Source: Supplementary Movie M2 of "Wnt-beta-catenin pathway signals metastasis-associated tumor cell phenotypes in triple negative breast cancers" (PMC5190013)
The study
The authors use cultured triple-negative breast cancer cell lines to ask whether Wnt-beta-catenin signalling plays a part in behaviours linked to metastasis, such as migration on fibronectin, invasion and colony growth. They use drugs, siRNA and Wnt3A-conditioned medium.

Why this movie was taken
It belongs to a pair of live scratch-wound recordings, vehicle control and sulindac sulfide (50 µM, used as a Wnt signalling inhibitor). There is no caption; from file order and content this is probably the treated culture, but that is not certain. Live human MDA-MB231 cells border a cell-free, fibronectin-coated scratch running vertically through the single panel. Bright-field, no fluorescent marker, 10x objective, spinning-disk confocal system on an inverted microscope; one frame about every 10 min, 90 frames. The printed clock runs from about 7 s to 53,421 s (about 14.8 h); Z = 50.05 is also printed. No scale bar.

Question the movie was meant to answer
How do the cells at and behind the scratch edges behave over time in this condition, including their shape, protrusions and any movement relative to the open area?

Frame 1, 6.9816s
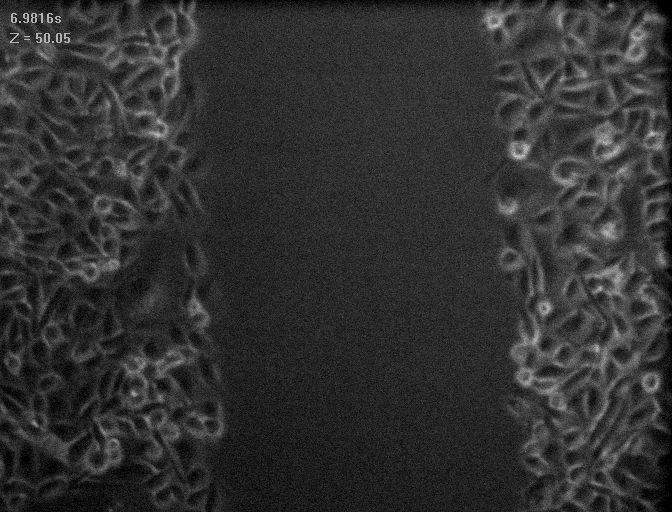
MDA-MB231 cells are mesenchymal-like breast cancer cells that, from other work, make little E-cadherin, so they tend to migrate as loosely attached individuals rather than as a cohesive sheet. A scratch frees cells at its border from neighbours on one side. Normally integrins grip the fibronectin there, Rac- and Arp2/3-driven actin pushes out lamellipodia, and actomyosin contraction pulls the cell body after them. The experiment asks whether this response depends on Wnt-beta-catenin signalling, which could act by changing transcription of motility genes over hours. If this is the sulindac sulfide culture, the drug is not a clean probe: it also inhibits cyclooxygenases and can be toxic, so slow closure alone would not prove a Wnt effect.

At the start, both populations are dense and the gap between them is empty of cells. Most cells are attached and spread, polygonal or spindle-shaped, without a shared orientation toward the gap; several at the margins lie parallel to it. Scattered rounded, refractile cells, some right on the edge, could be dividing, loosened by the scratch or dying, which one frame cannot settle. No broad lamellipodia reach into the gap, though thin ones would be hard to see at this contrast, so the edge cells do not yet look polarized for migration.

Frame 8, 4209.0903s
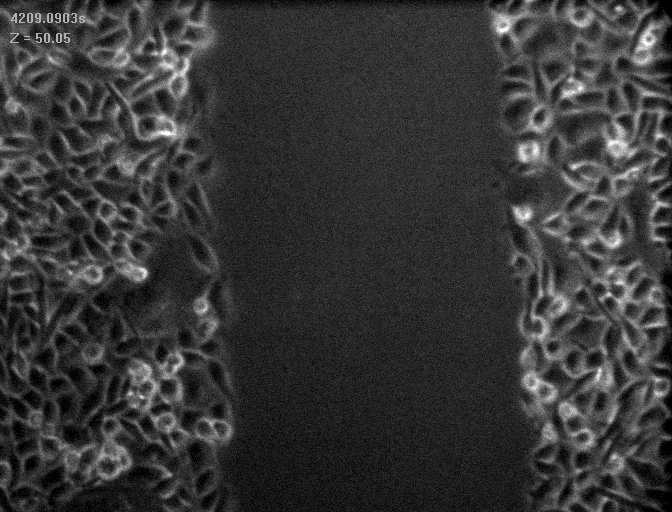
Over these 70 minutes the MDA-MB231 cells remodel their shape and attachment but make little net advance into the fibronectin-coated gap. Both margins shift slightly the same way, together with cells far behind them, so most of that displacement is probably stage drift; any narrowing is small.

The clearest activity is local. A rounded cell just behind one margin becomes larger and irregular, and a round cell on that margin turns small and angular. These changes suggest re-adhesion and spreading after scratching, with integrin contacts and cortical tension readjusting; for the first cell, the end of a division is also possible. Other edge cells stay rounded, and many remain elongated along the border without broad protrusions into the gap.

The sharper outlines at the end affect the whole field, so they do not show widespread rounding or death. Ordinary recovery from scratching is a weak explanation for the slow start, because in the paired recording, probably the vehicle culture, the gap already narrows by about 15% over the same time. That difference still does not single out blocked Wnt signalling.

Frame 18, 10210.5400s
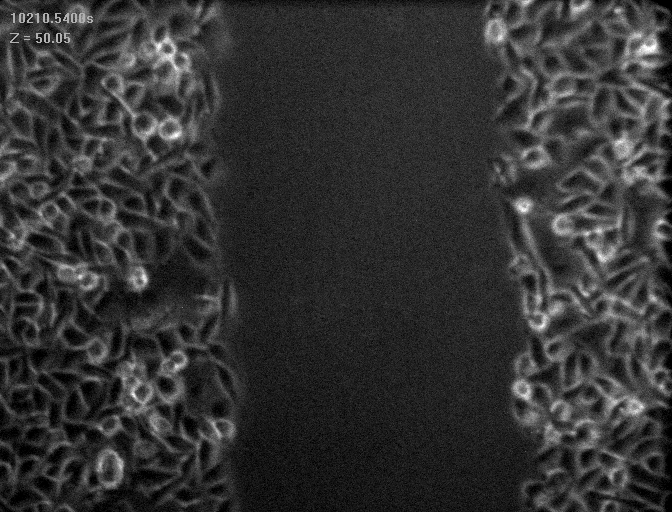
Both populations are now clearly motile, but their movement is mostly local rearrangement rather than directed closure. Over 100 minutes, cells behind the margins change neighbours and shape, and some clustered polygonal cells become elongated. The gap narrows by only about 3%. The cytoskeleton is therefore still active, which argues against general paralysis or widespread death, while persistent polarity toward the gap is weak.

At one margin, a rounded cell gives way to two adjacent rounded bodies, and the one nearer the gap then flattens at the border. That could be division followed by daughter spreading, or a neighbour re-attaching. At the opposite margin, a refractile cell loses its roundness and spreads. Behind it, neighbours crowd in around a smooth area several cells wide that has held a hazy centre since the start; this is probably not bare substrate but one very broad, flat cell, perhaps polyploid, as giant flat cells also occur in the paired culture. Other edge cells stay spindle-shaped along the border, and one bright round cell remains there, perhaps poorly attached.

Weak Rac-driven protrusion or poor front–rear polarity could produce this pattern. In the paired recording, probably the vehicle culture, the gap has already lost about a third of its width by this time, so a treatment effect is plausible, though not specifically one on Wnt signalling.

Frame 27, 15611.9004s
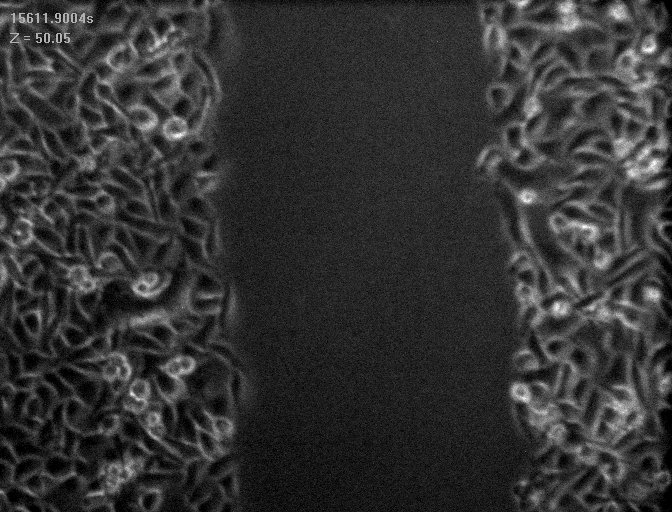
The MDA-MB231 cells keep rearranging, but little of that motility becomes advance into the gap, which narrows by only about 3–4% over these 90 minutes. The advance is patchy on both sides. One margin moves forward mainly in its upper part, by about half a cell width, where a small irregular edge cell rounds up and then lengthens at the border, and a neighbour rounds and protrudes slightly. The quieter margin hardly moves above but creeps forward by a similar amount in its lower part. Cells deeper in each sheet do not shift with them, so this is local movement rather than drift. Adhesion and contractility are evidently working; stable, gap-directed protrusion along the whole front probably is not.

Behind the edges, cells lengthen into curved, aligned groups; crowding and contact guidance by neighbours may orient them more than the free edge does. In the area I took for a broad, flat cell behind the quieter margin, the haze now condenses into a bright elongated band, as if that cell were drawing its margins inward and thickening.

Some rounded cells change fate: a large one deep in the sheet breaks into a cluster of small refractile bodies, suggesting apoptotic blebbing or abnormal division, while a bright cell beside the flat one resolves into two bodies, possibly daughters. Another stays round throughout, longer than mitosis usually lasts. Such isolated events do not demonstrate drug toxicity.

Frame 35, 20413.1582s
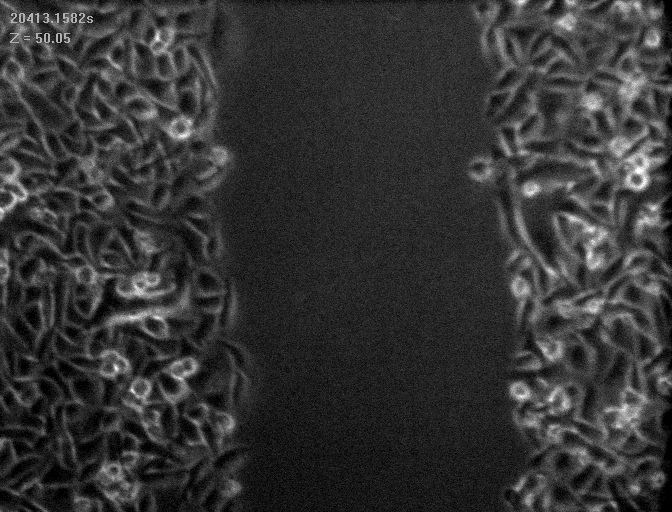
The MDA-MB231 edge cells now enter the gap mainly by rounding outward, not by crawling, and most of both margins gains little over these 80 minutes. On the more active margin, the irregular leading cell shifts slightly outward and becomes a round, refractile body beyond its neighbours. Opposite it, a round body appears late in the interval, within about 10 minutes, just outside the border and then presses against an edge cell; it could be an edge cell that rounded or a loosened cell that landed there. Raised cortical tension and weakened integrin contacts, as in mitotic entry or partial detachment, would explain both; neither shows a broad lamellipodium.

Adhesion can still recover: a rounded cell higher on the active margin has flattened and become angular. Just behind that margin, long cells bow around a widening area that is darker than the empty gap, so a broad, flat cell probably fills it rather than bare substrate. Behind the quieter margin, the giant flat cell has drawn into a long, bright-rimmed spindle several ordinary cells in length. Contractility is therefore reshaping cells behind the border instead of drawing them forward.

Several bright cells stay round, and the possible daughters beside the giant cell remain rounded together, which weakens the case for normal division and respreading. Impaired adhesion is plausible, but a Wnt effect remains unproven.

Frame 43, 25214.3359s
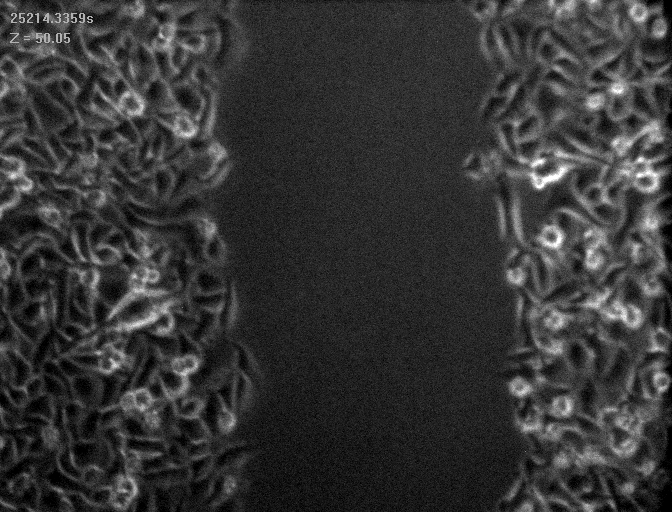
MDA-MB231 cells just behind the more active margin now undergo abrupt contractile collapse, while both fronts barely advance over these 80 minutes. The broad, dark cell bordered by the long cells draws within about 10 minutes into a bright, compact body, which turns knobbly and then stays rounded for the rest of the interval; the area it covered pales to bare substrate. Near the end, an elongated neighbour shortens just as quickly into an irregular, refractile mass.

Such speed suggests myosin II, probably through Rho-ROCK, pulling the cortex inward as integrin contacts fail; in HeLa cells, partial loss of adhesion is enough to trigger ROCK-dependent rounding within about 15–20 minutes (PMC10165398). The knobs look like blebs, as in early apoptosis or detachment. Mitotic rounding stays possible for the first cell, although it does not divide in this interval.

At the quieter margin, an edge cell is likewise replaced within about 20 minutes by a knobbly body that compacts into a small bright sphere, so collapse is not confined to one side. The giant spindle behind that margin shortens and thickens far more gradually.

The leading cell beyond the active margin becomes smaller, dimmer and angular, perhaps partly re-adhering, but builds no broad lamellipodium. Local adhesion loss or drug toxicity could limit closure independently of Wnt.

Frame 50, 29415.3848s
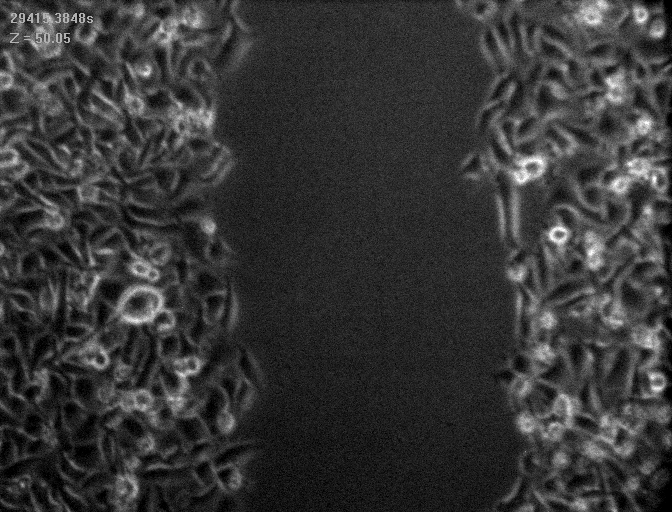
Cell rounding and breakdown now outpace migration: both MDA-MB231 fronts stay nearly stationary over these 70 minutes, and the leading cell beyond the more active margin remains angular without a broad lamellipodium.

The collapsed mass behind that margin smooths into a round body within about 20 minutes, then shrinks, keeping a small lobe at its side. The earlier collapsed cell also stays round and becomes smaller and more refractile. Such compaction without division favours shrinkage in early apoptosis, or detachment, although prolonged mitotic arrest is possible.

Behind the quieter margin, the giant spindle gradually withdraws its pointed ends and becomes nearly spherical, about twice as wide as ordinary rounded cells. This ends a retraction that began hours earlier, when the cell was broad and flat. Ordinary mitotic rounding is much faster, so slow release of integrin contacts under cortical tension, in a possibly polyploid cell, fits better. Nearer that edge, a bright round cell gives way within 10–20 minutes to a granular cluster that persists, resembling apoptotic fragmentation.

Most neighbours remain spread and keep rearranging, so damage is not general; drug toxicity is plausible, but not shown.

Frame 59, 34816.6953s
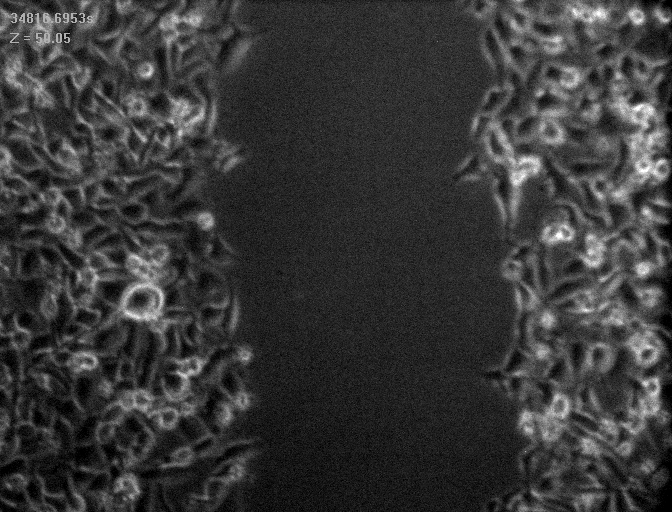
The MDA-MB231 cells still do not close the scratch: both fronts stay almost in place over these 90 minutes, although two edge cells on the more active margin lengthen thin, pointed processes into the gap. On the quieter margin, one bulging cell or tight pair starts to edge outward by about a third of a cell diameter. Actin-driven protrusion and some traction therefore persist, but there are no broad lamellipodia, and few cell bodies follow.

Just behind the active margin, the first collapsed cell dims and shrinks, then gives way within about 20 minutes to two similar, adjoining bodies. If they are daughters, the cell stayed round for well over 100 minutes, so mitosis was probably delayed, perhaps by a spindle problem; apoptotic fragmentation remains possible, because neither body spreads.

The second collapsed mass becomes irregular without dividing. The giant cell behind the quieter margin stays spherical and undivided, consistent with lasting detachment or with mitotic arrest. At that margin, an elongated edge cell loses its shape and a refractile body appears, suggesting that weakened adhesion or contractile rounding can remove potential leaders. A drug effect on division or survival is plausible, but unproven.

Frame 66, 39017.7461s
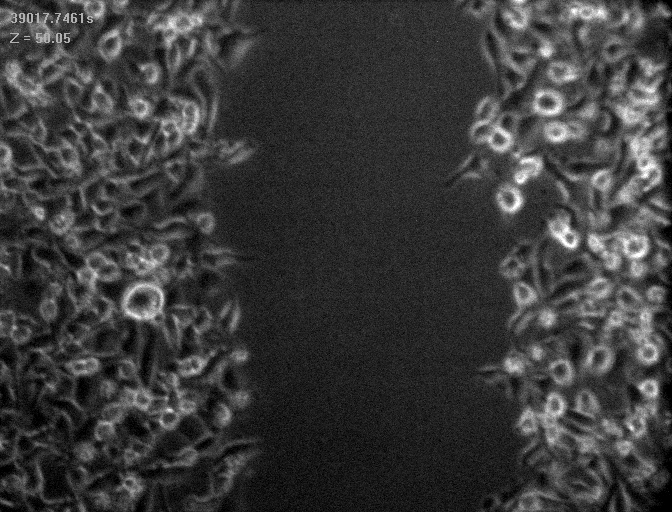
The MDA-MB231 cells at the more active margin now lose attached edge cells faster than they gain ground. A spindle cell that stretched along the border keeps its long process for about 20 minutes, then shortens and becomes a bright sphere over roughly the next half hour, and finally separates from its neighbour. This leaves the front more open. An elongated cell just above it and a large one deeper in the sheet also round up. Rising Rho-myosin cortical tension and released integrin contacts probably drive this; mitotic entry remains possible, but none of these cells divides here.

The two bodies from the first collapsed cell stay small, rounded and in contact, still without spreading, which makes healthy daughters less likely. The oversized cell remains spherical and undivided.

Protrusion nevertheless continues. The leading angular cell extends its thin process further, and on the quieter margin one cell pushes a narrow process into the gap. Beside it, the bulging cell or pair keeps moving outward, by nearly half a cell diameter, on a stretched link to the sheet, so some traction survives. Actin assembly works locally, but unstable adhesion may keep most protrusions from becoming sustained advance. Toxicity and reduced Wnt signalling remain indistinguishable here.

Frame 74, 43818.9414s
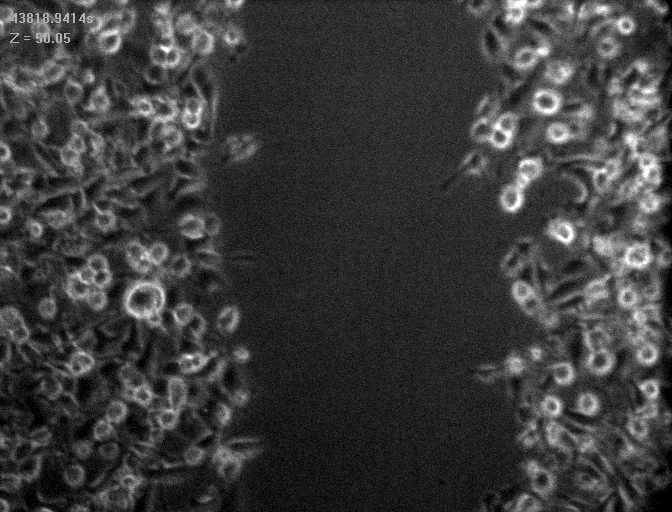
Rounding spreads through the MDA-MB231 cells on both sides, and neither front as a whole gains ground over these 80 minutes. On the quieter margin, a spread cell near one end of the border and an elongated one lower down become rounded, and clusters of rounded cells become more evident behind them. Loss of integrin grip under continuing actomyosin tension would explain this, although a slight focus change may exaggerate it.

That margin also sheds its two outgrowths in different ways. The bulging cell or pair loses its link to the sheet and continues outward alone, so a cell freed from neighbours can still migrate. Below it, the thin process loses contact with its shrinking cell and leaves a fragment on the substrate, as when a fixed tip outlasts the pull behind it.

At the more active margin, the recently rounded spindle cell elongates toward the refractile mass beside it, touches it within about 30 minutes, then rounds again without spreading. Contact or a retraction fibre may have pulled it back, so it was not fully detached. Nearby, a long cell shortens into a crescent, enlarging the cell-poor bay, while a paired refractile body comes to look like one rounded cell, further weakening the daughter-cell reading.

The oversized sphere still does not divide. The leading angular cell keeps its process while its body barely follows. Failing adhesion or toxicity could cause this without any Wnt effect.

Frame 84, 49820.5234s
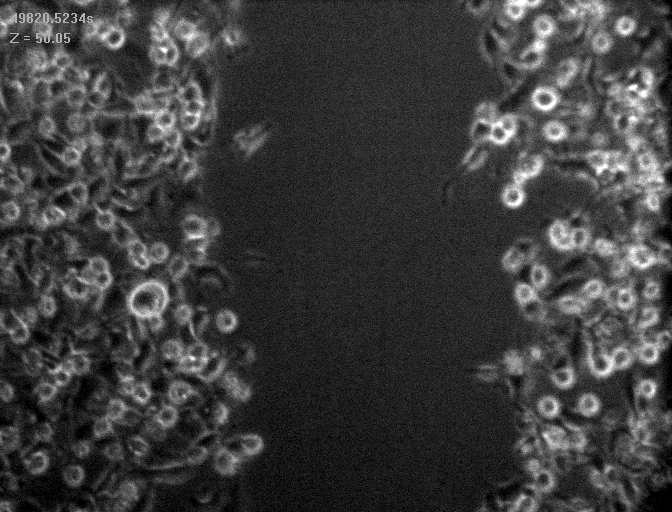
The MDA-MB231 cells continue to lose spread shape and break down, and over these 100 minutes neither front gains much ground. At the more active margin, the mass that the former spindle cell touched is smooth and round at first, then turns granular within about 10 minutes and stays knobbly. That abrupt, lasting change suggests apoptotic blebbing; its partner stays round. Across the bay, the paired-then-single body also becomes irregular, and a smaller rounded cell appears against it, either a neighbour losing adhesion or a late division product. An elongated cell below it shortens into an oval within about 20 minutes.

On the quieter margin, an oval edge cell becomes a sphere, and the elongated cells near its lower end become plump, rounded bodies. The oversized sphere remains undivided.

Motility is not abolished: the leading angular cell narrows along a longer, curving process, and the cell lying beyond the quieter margin shifts slightly outward. Probably protrusion outlasts the adhesion needed for traction, whether through toxicity or altered Wnt signalling.

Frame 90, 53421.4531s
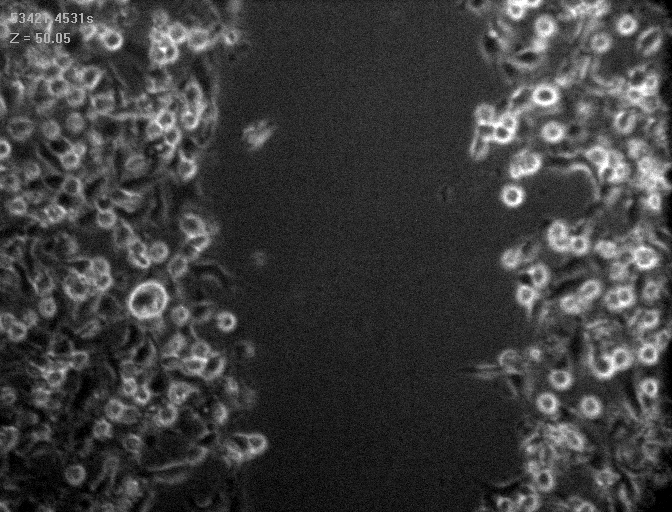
The leading MDA-MB231 cell at the more active margin now loses its foothold. Its long process loses continuity within about 10 minutes, leaving a faint streak at its former tip, and over the next half hour or so the body shortens back toward its neighbours as a plump oval. The tip probably stayed bound to fibronectin while actomyosin recoil broke or thinned the process, supporting the idea that this protrusion lacked the adhesion needed to pull the body forward.

Behind it, the bay becomes more open as a cell along its border draws into a smooth arc, as expected when tension runs between the remaining attachments. The granular mass and the oversized sphere persist, with neither respreading nor division.

Some motility remains: lower on this margin, thin processes lengthen into the gap as the adjoining granular body gains a clearer oval outline, and the isolated cell beyond the quieter margin still edges outward.

After nearly 15 hours, the scratch keeps about four-fifths of its width, whereas in the paired recording, probably the vehicle culture, it has closed. Failed adhesion and traction fit better than absent motility. The comparison makes a treatment effect likely if this is the sulindac sulfide culture, but it cannot separate toxicity or other drug targets from Wnt inhibition.

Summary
Scratching gives MDA-MB231 cells a free edge. Closure then requires actin-driven protrusion, integrin grip on fibronectin and myosin traction to work in sequence. Here the cells kept changing shape and neighbours, but this rarely became advance: the gap lost only about a fifth of its width in 14.8 h, more than half of that by 4.3 h, when some rounded cells were respreading and both populations rearranged. In the paired recording, probably the vehicle culture, the gap halved by 4.3 h and had closed by the end. From about 5.7 to 8.2 h, single cells behind or at the margins collapsed within tens of minutes, while a giant flat cell finished a much slower retraction, through a spindle, into a sphere. By 10.8 h, a few edge cells held thin processes toward the gap, while border cells rounded up. Rounding then spread through both sides, and by 14.8 h round, refractile cells were common, the front was ragged and the leading cell's process had been lost. One cell or pair left the quieter margin and kept moving outward. The likeliest mechanism is weakening adhesion under persisting actomyosin tension, so that most protrusions could not pull bodies forward. Some cells probably died; others may have been held in mitosis. No molecule was visualised, so integrin, Rho-myosin and Wnt roles are inferences.

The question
The movie answers the descriptive question. Edge cells begin spread or spindle-shaped, often parallel to the gap (7 s), and advance in patches, by up to one or two cell widths, mostly before 29,415 s. At 39,018 s, some extend thin processes, with no clear broad lamellipodia, amid increasing rounding. At 53,421 s, rounding is widespread on both sides, the scratch is wide open and there is little later gain; one cell or pair lies isolated in the gap. Low contrast could hide thin lamellipodia. The paired culture stays largely spread and closes, which supports this being the treated one and a strong treatment effect, although that rests on one recording each and an unlabelled file. Wnt inhibition as the cause is not answered: sulindac sulfide lowers β-catenin/TCF transcription in colorectal cells (PMC2395323), but it also inhibits cyclooxygenases (PMC9913705), and at 50 µM it blocks TNFα-driven nuclear entry of NF-κB in MDA-MB-231 cells (PMC4884969).

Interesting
1. *Giant cell's slow retraction.* A flat cell several neighbours wide behind the quieter margin draws into a spindle from about 4 h, becomes a sphere about twice the usual diameter by about 8–9 h and stays undivided to the end. Hours of retraction argue against ordinary mitotic rounding; a polyploid cell losing adhesion is likelier (moderate confidence). Later internal contours might suggest a vacuole or engulfed cell (low confidence). Test with H2B and membrane reporters, phospho-histone H3 and a death dye.

2. *Protrusion without traction.* The leading cell lengthens a process (about 9.7–13.8 h), then loses it, leaving residue at its former tip; a cell on the quieter margin does the same from about 12 h. Adhesion may have outlived the process at the tip yet failed to support the body (moderate confidence). Yet the isolated cell or pair advances nearly two cell diameters over about 7 h, so traction fails unevenly. Test with paxillin and F-actin reporters, traction microscopy and varied fibronectin density.

3. *Delayed, widespread rounding.* Clearly ring-shaped cells increase about threefold between 1.2 and 14.8 h, most steeply after about 8 h and including far from the scratch, but hardly change in the paired culture, so wounding alone is an unlikely cause (fairly high confidence). Slow toxicity, adhesion loss or mitotic delay could explain it; 50 µM has been treated as non-cytotoxic for these cells elsewhere (PMC4884969), so death should be measured, not assumed. Test with washout, caspase or ROCK inhibition, and β-catenin rescue.

